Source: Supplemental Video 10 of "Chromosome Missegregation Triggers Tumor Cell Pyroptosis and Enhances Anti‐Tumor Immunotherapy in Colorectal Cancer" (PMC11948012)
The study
The authors work with colorectal cancer cells and ask how chromosome segregation in mitosis is controlled, and what errors in it mean for the tumour cells and for immunity. They raise or lower the levels of candidate mitotic regulators and film dividing cells.

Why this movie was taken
It shows living human HCT116 colorectal cancer cells in which BUB1B, a mitotic checkpoint gene, is knocked down with an shRNA (shBUB1B). Its partner, Video 9, shows control shRNA cells. According to the methods, nuclei were stained with Hoechst 33342, a DNA dye, and imaged on an inverted fluorescence microscope every 5 min; the signal is displayed in green, presumably as a false colour. Single panel, 9 frames. The printed clock runs from 00:00 to 00:40, read as hours:minutes, which fits the 5 min interval. No scale bar is visible. The authors measure mitotic time from nuclear envelope breakdown to the onset of anaphase.

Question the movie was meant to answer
How does the stained DNA change in shape and position as a BUB1B-knockdown cell divides, and with what timing?

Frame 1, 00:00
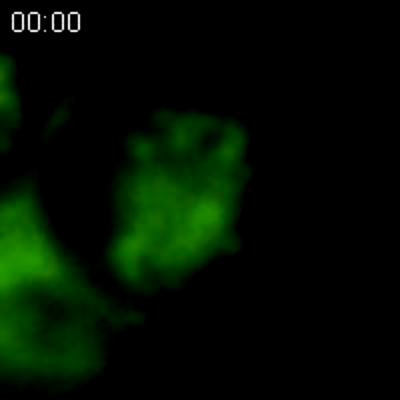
BUB1B encodes BubR1, a core part of the spindle assembly checkpoint. In a normal mitosis, chromosomes condense, the nuclear envelope breaks down, and microtubules capture kinetochores. Unattached kinetochores catalyse assembly of a complex of BubR1, BUB3, MAD2 and CDC20 that inhibits APC/C, so securin and cyclin B persist and sister chromatids stay joined. BubR1 also brings PP2A-B56 to kinetochores, which stabilises their microtubule attachments (PMC10155811). In other mammalian cells, depleting BubR1 disables the checkpoint and shortens the time from envelope breakdown to anaphase (PMC5155540), so anaphase could come early with misplaced chromosomes. This HCT116 knockdown tests that through the shape and timing of the Hoechst-stained DNA.

At the start, the central cell has not gathered its chromosomes into a metaphase plate. It is probably already in early prometaphase, because its stained mass lacks the smooth outline of an intact nucleus: short knobs and rods project along its edge, and at the fainter end they surround a small hollow. These are probably condensed chromosome arms. A dark margin and a fragment of a faint arc beyond it suggest that the cell's own cytoplasm lies outside the mass and is nearly unstained. A nearby cell does show stain in a thin process and around a dark hollow, so the label is not strictly nuclear. The envelope itself is unlabelled, and its breakdown probably came before filming began.

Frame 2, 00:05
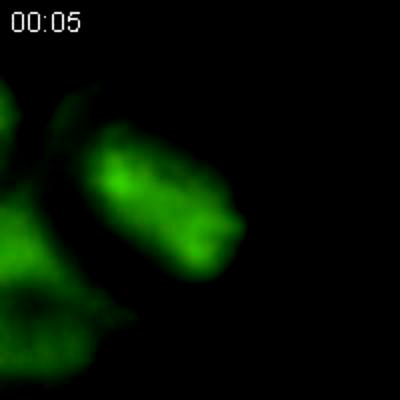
The central cell has probably moved through prometaphase, its chromosomes drawing together into a thick band. In 5 min the broad, uneven mass has narrowed by roughly a quarter to a third with little change in length, and its long axis now runs in a different direction. The knobbly end has been gathered in, and the brightest patches sit near the band's two ends. Total Hoechst signal from the cell rose by at least a third while its neighbours changed little. Packing the same DNA more tightly should not add that much, so dye uptake or sharper focus probably contributes to the brightening. In other cells, dynein and CENP-E move chromosomes along microtubules toward the spindle equator while kinetochores gain end-on attachments. Such gathering despite BUB1B knockdown would fit residual BubR1, or congression that is only partly impaired.

The bar is wide for an edge-on metaphase plate, and a bump projects from one end. The bump could be poorly aligned chromosomes, as weak PP2A-B56 recruitment would predict, or arms still being gathered in; the fainter flank may be chromatin out of focus. Two masses separating along the bar is less likely, because signal runs unbroken between its ends. No anaphase gap is visible.

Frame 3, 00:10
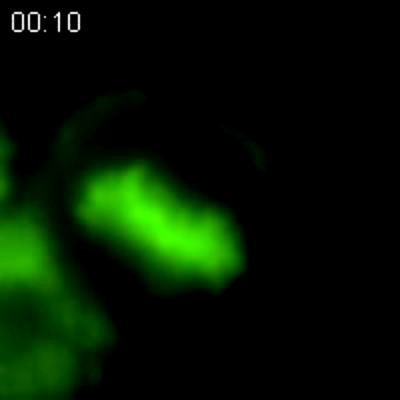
The central cell is still drawing its chromosomes toward the spindle equator, and its DNA now forms something close to a metaphase plate seen edge-on. The band has narrowed by about 15% at half its peak brightness, and the Hoechst peak runs unbroken along its middle instead of sitting near the two ends. This makes two separating masses at 00:05 still less likely. The narrowing shows chromosomes concentrating at the equator. The brightness is weaker evidence of tighter packing, because total signal again rose by about a third, more than redistributing the same DNA would give; the neighbours did not brighten similarly.

The plate is not clean: its ends are broad, and blunt projections stick out from one flank. These could be chromosomes whose kinetochores lack stable end-on attachment, as BubR1 loss would predict, or normal late prometaphase arms. A dark zone separates the band from a longer stretch of the faint arc, probably the rounded cell's edge, which places the ragged margin in chromatin. No anaphase gap has opened, so sisters probably remain joined, and any checkpoint weakness has not yet visibly triggered separation.

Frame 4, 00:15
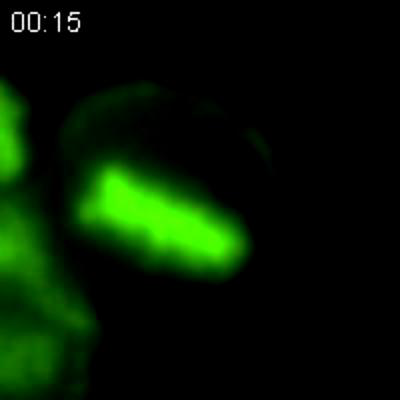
The central cell has now assembled a metaphase plate: its chromosomes lie in a straighter, cleaner-edged bar than at 00:10, of about the same width, with bright Hoechst signal unbroken along its length. Most chromosomes are therefore probably held near the spindle equator by opposing microtubule pulls, with cohesin still joining the sisters. Brightness does not measure compaction here, because the plate's core is saturated and a neighbour at the field edge also brightened, perhaps by moving or coming into focus.

Most of the blunt projections have been drawn in, which favours ordinary late congression over lasting attachment failure for those. A dimmer lobe remains beside one end of the plate, with a small bump along the same flank. The lobe could be a chromosome not fully aligned, as weak BubR1–PP2A-B56 activity would predict, or part of a tilted plate.

No anaphase gap is visible, so knockdown has not prevented near-complete alignment here. Residual BubR1 may be enough, but alignment does not show that the checkpoint works, since attachment can finish before a weakened brake fails.

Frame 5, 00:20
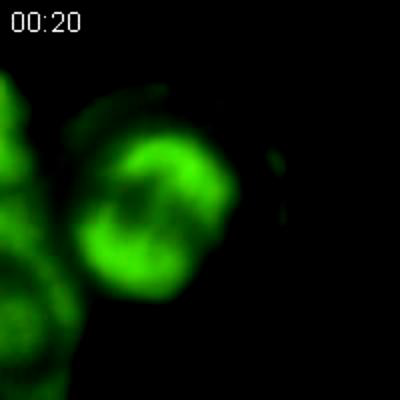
The cell has entered anaphase: its single metaphase plate has split into two chromatin masses that moved apart at right angles to the plate, toward opposite poles. Anaphase therefore began between 00:15 and 00:20. Underneath, APC/C-CDC20 has probably driven destruction of securin and cyclin B, freeing separase to cut cohesin while shortening kinetochore fibres pull the sisters poleward. Both masses curve with their ends trailing toward the equator, as lagging outer chromosome arms would.

A faint strand of Hoechst signal crosses the gap, and one mass has a dim tail at one end. These could be chromatin bridges or lagging chromosomes, as faulty attachment after BubR1 loss would predict, but ordinary trailing arms or blurred cytoplasmic stain would look similar.

Separation came soon after the plate formed, compatible with a weakened checkpoint. However, nuclear envelope breakdown was not seen, so mitosis cannot be called accelerated without the control.

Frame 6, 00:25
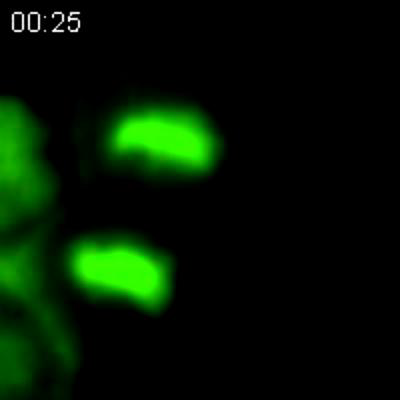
The cell has carried its sister chromatids further apart and is now in late anaphase, with two short, dense chromatin bars. The distance between their centres has grown by roughly half in 5 min, probably through continued kinetochore-fibre shortening plus anaphase B, in which midzone microtubules slide and elongate the spindle. Each mass covers 20–25% less area and is brighter, while neighbours did not brighten similarly. This could be further compaction, but a change in focus or tilt could do the same. Evidence from other cells conflicts: live imaging placed peak compaction in late anaphase, whereas electron microscopy of human RPE1 cells found chromosome volume already rising then (PMC11346515).

The strand across the gap has gone, so a persistent thick bridge is unlikely and trailing arms or blurred stain now fit 00:20 better. The surrounding cytoplasm has darkened too, so a thin bridge could be hidden. The lower mass keeps a small projection, but it points poleward, unlike a lagging chromosome. The two masses match in area and Hoechst signal to within a few percent, though their cores are saturated. Segregation looks grossly clean despite knockdown, but such a match cannot exclude one or a few missegregated chromosomes. No cleavage furrow can be seen.

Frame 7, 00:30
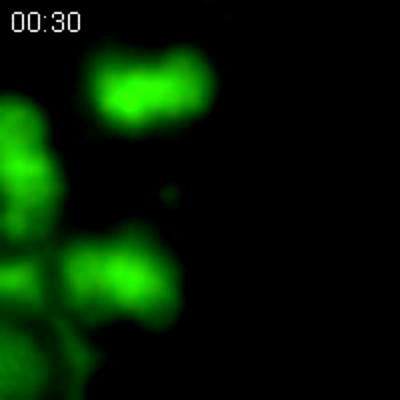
The daughter chromatin is probably passing from late anaphase into telophase. The two masses lie roughly 35% further apart, mostly because the upper one moved, so the spindle is probably still elongating, helped by anaphase B sliding and cortical pulling. Both masses are broader, with softer, less uniformly bright Hoechst signal and a shallow notch facing the pole; the lower one also has a dim bulge toward the midzone, perhaps trailing arms or blur. Phosphatases such as PP1 and PP2A-B55 are probably reversing CDK1 phosphorylation, letting chromatin loosen and envelope reassemble, although no envelope is labelled. Neighbours brightened while the daughters dimmed, so a focus or display-scaling change could exaggerate the loosening.

A faint, isolated spot now lies between the daughters, off to one side of the line joining them. It could be a lagging chromosome or fragment, as faulty attachment after BubR1 loss might predict, and would qualify the "grossly clean" segregation at 00:25. Yet it carries under 1% of one daughter's signal and is no brighter than the earlier faint arc at the cell edge, so it could equally be midzone or cytoplasmic stain, or debris; persistence or a micronucleus would favour DNA. No furrow is visible.

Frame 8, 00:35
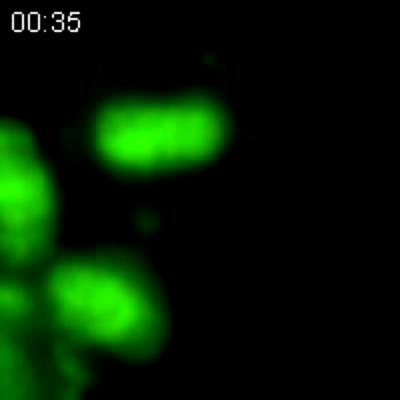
The daughters have probably stopped moving apart and are in telophase, rebuilding nuclei. The distance between their chromatin masses is about 6% shorter after the rapid gains up to 00:30; the neighbours shifted the same general way, so most of the apparent movement is field drift. Rapid spindle elongation has therefore probably ended. Both masses now cover nearly a fifth more area. The upper mass has largely lost its poleward notch, and the lower one is a rounder, tilted oval with a dimmer rim. Envelope reassembly and early decondensation would broaden and round the chromatin like this. Neither mass dimmed as it spread, as simple loosening would predict, so focus, display scaling or stain at the rim may account for some of the growth.

A faint spot persists, now nearer the line between the daughters, making random noise less likely at 00:30. A lagging chromosome or fragment, as BubR1 loss might cause, remains possible, but weak stain in the intercellular bridge or debris would fit too, especially since another dim speck now lies beyond the upper daughter. No furrow is visible, so cytokinesis cannot be judged.

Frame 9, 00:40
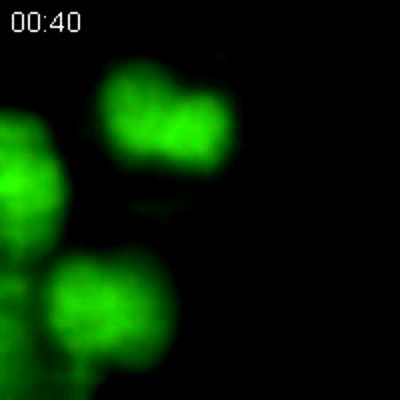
The daughters are continuing through telophase, and their chromatin is now probably decondensing as nuclei reform. Both masses cover roughly 20–25% more area, now with dimmer, more graded Hoechst signal, which supports loosening better than 00:35 did. Falling CDK1 phosphorylation and nuclear import through new pores would drive such swelling, although defocus could contribute. The centres are about 12% further apart than at 00:35 but only about 5% beyond 00:30. Both masses spread mainly poleward, which shifts their centres, so this is not clear renewed spindle elongation.

Expansion is uneven: the upper mass has a broad, dim lobe joined at a waist to a compact, brighter one, while the lower mass has filled out into a smoother oval. Lobed nuclei can follow missegregation, but normal early nuclei are often irregular, and tilting or cytoplasmic stain could also contribute.

The midway spot has faded into a faint smear, weakening the lagging-chromosome reading; no distinct micronucleus is visible. Thus this knockdown cell aligned its chromosomes, began anaphase between 00:15 and 00:20, and divided its DNA into two similar masses. Small aneuploidies, cytokinesis and accelerated mitosis remain unresolved.

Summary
BubR1, encoded by BUB1B, helps restrain APC/C-CDC20 until kinetochores are attached, and recruits PP2A-B56 to stabilise their microtubules. Losing it should permit early anaphase with misplaced chromosomes. In this knockdown cell, the ragged, knobbly Hoechst mass at 00:00, probably early prometaphase, gathered into a thick band by 00:05 and a near-plate by 00:10. Most projections had been drawn in by 00:15, leaving a metaphase plate with one dim lobe. Sister masses had separated by 00:20, so anaphase began between 00:15 and 00:20, presumably after separase cut cohesin. The distance between them then doubled by 00:30, probably through kinetochore-fibre shortening and spindle elongation, and afterwards changed little. The masses broadened from 00:30 and were also dimmer by 00:40, consistent with telophase decondensation. The cell therefore congressed and divided its DNA into two similar masses. Residual BubR1 could explain this, but neither knockdown level nor checkpoint activity is shown.

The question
The movie answers this partly. The DNA changes from a ragged mass (00:00) to a band (00:05–00:10), a plate (00:15), two curved masses (00:20), compact bars (00:25), and broader, irregular masses (00:30–00:40). Anaphase onset is bracketed by 00:15 and 00:20, and the straight plate lasted less than 10 min. In the control shRNA cell (Video 9), a smooth-edged nucleus becomes ragged between 00:00 and 00:05, a plate is visible from 00:15 to 00:30, and two masses can be told apart only from about 00:45. The shorter plate stage after knockdown fits a weakened checkpoint. However, the knockdown movie probably starts after envelope breakdown, so breakdown to anaphase took at least 15 min with no upper limit, and the control's tilted division hides its exact anaphase onset. One cell of each cannot establish acceleration. Small segregation errors are below what these blurred frames resolve.

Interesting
1. The daughters' chromatin is irregular at 00:40, with the upper mass two-lobed. This could mean uneven envelope reassembly around poorly clustered chromosomes, or just normal early telophase. Confidence in the shape is moderate, in a defect low. Lamin and H2B reporters, followed for hours in knockdown, control and rescued cells, would test it.

2. A faint spot lies between the daughters at 00:30 and 00:35 and becomes a smear by 00:40. It carries about 1% or less of one daughter's signal, and could be lagging DNA, stain in the intercellular bridge, or debris. Confidence that it is DNA is low. H2B with centromere and tubulin markers in z-stacks would distinguish these, and later micronuclei with cGAS would bear on immunity.

3. Between 00:20 and 00:30 the upper mass travelled much further than the lower, which lay beside neighbours, and the division axis turned by about 20 degrees. The asymmetry is clearest after 00:25, when the adjacent neighbour's outer edge shifted little. Neighbour contact may limit spindle movement or cell elongation on that side. Confidence in the asymmetry is moderate, given field drift, and in the cause low. Membrane and spindle-pole markers in isolated versus crowded cells would test it.

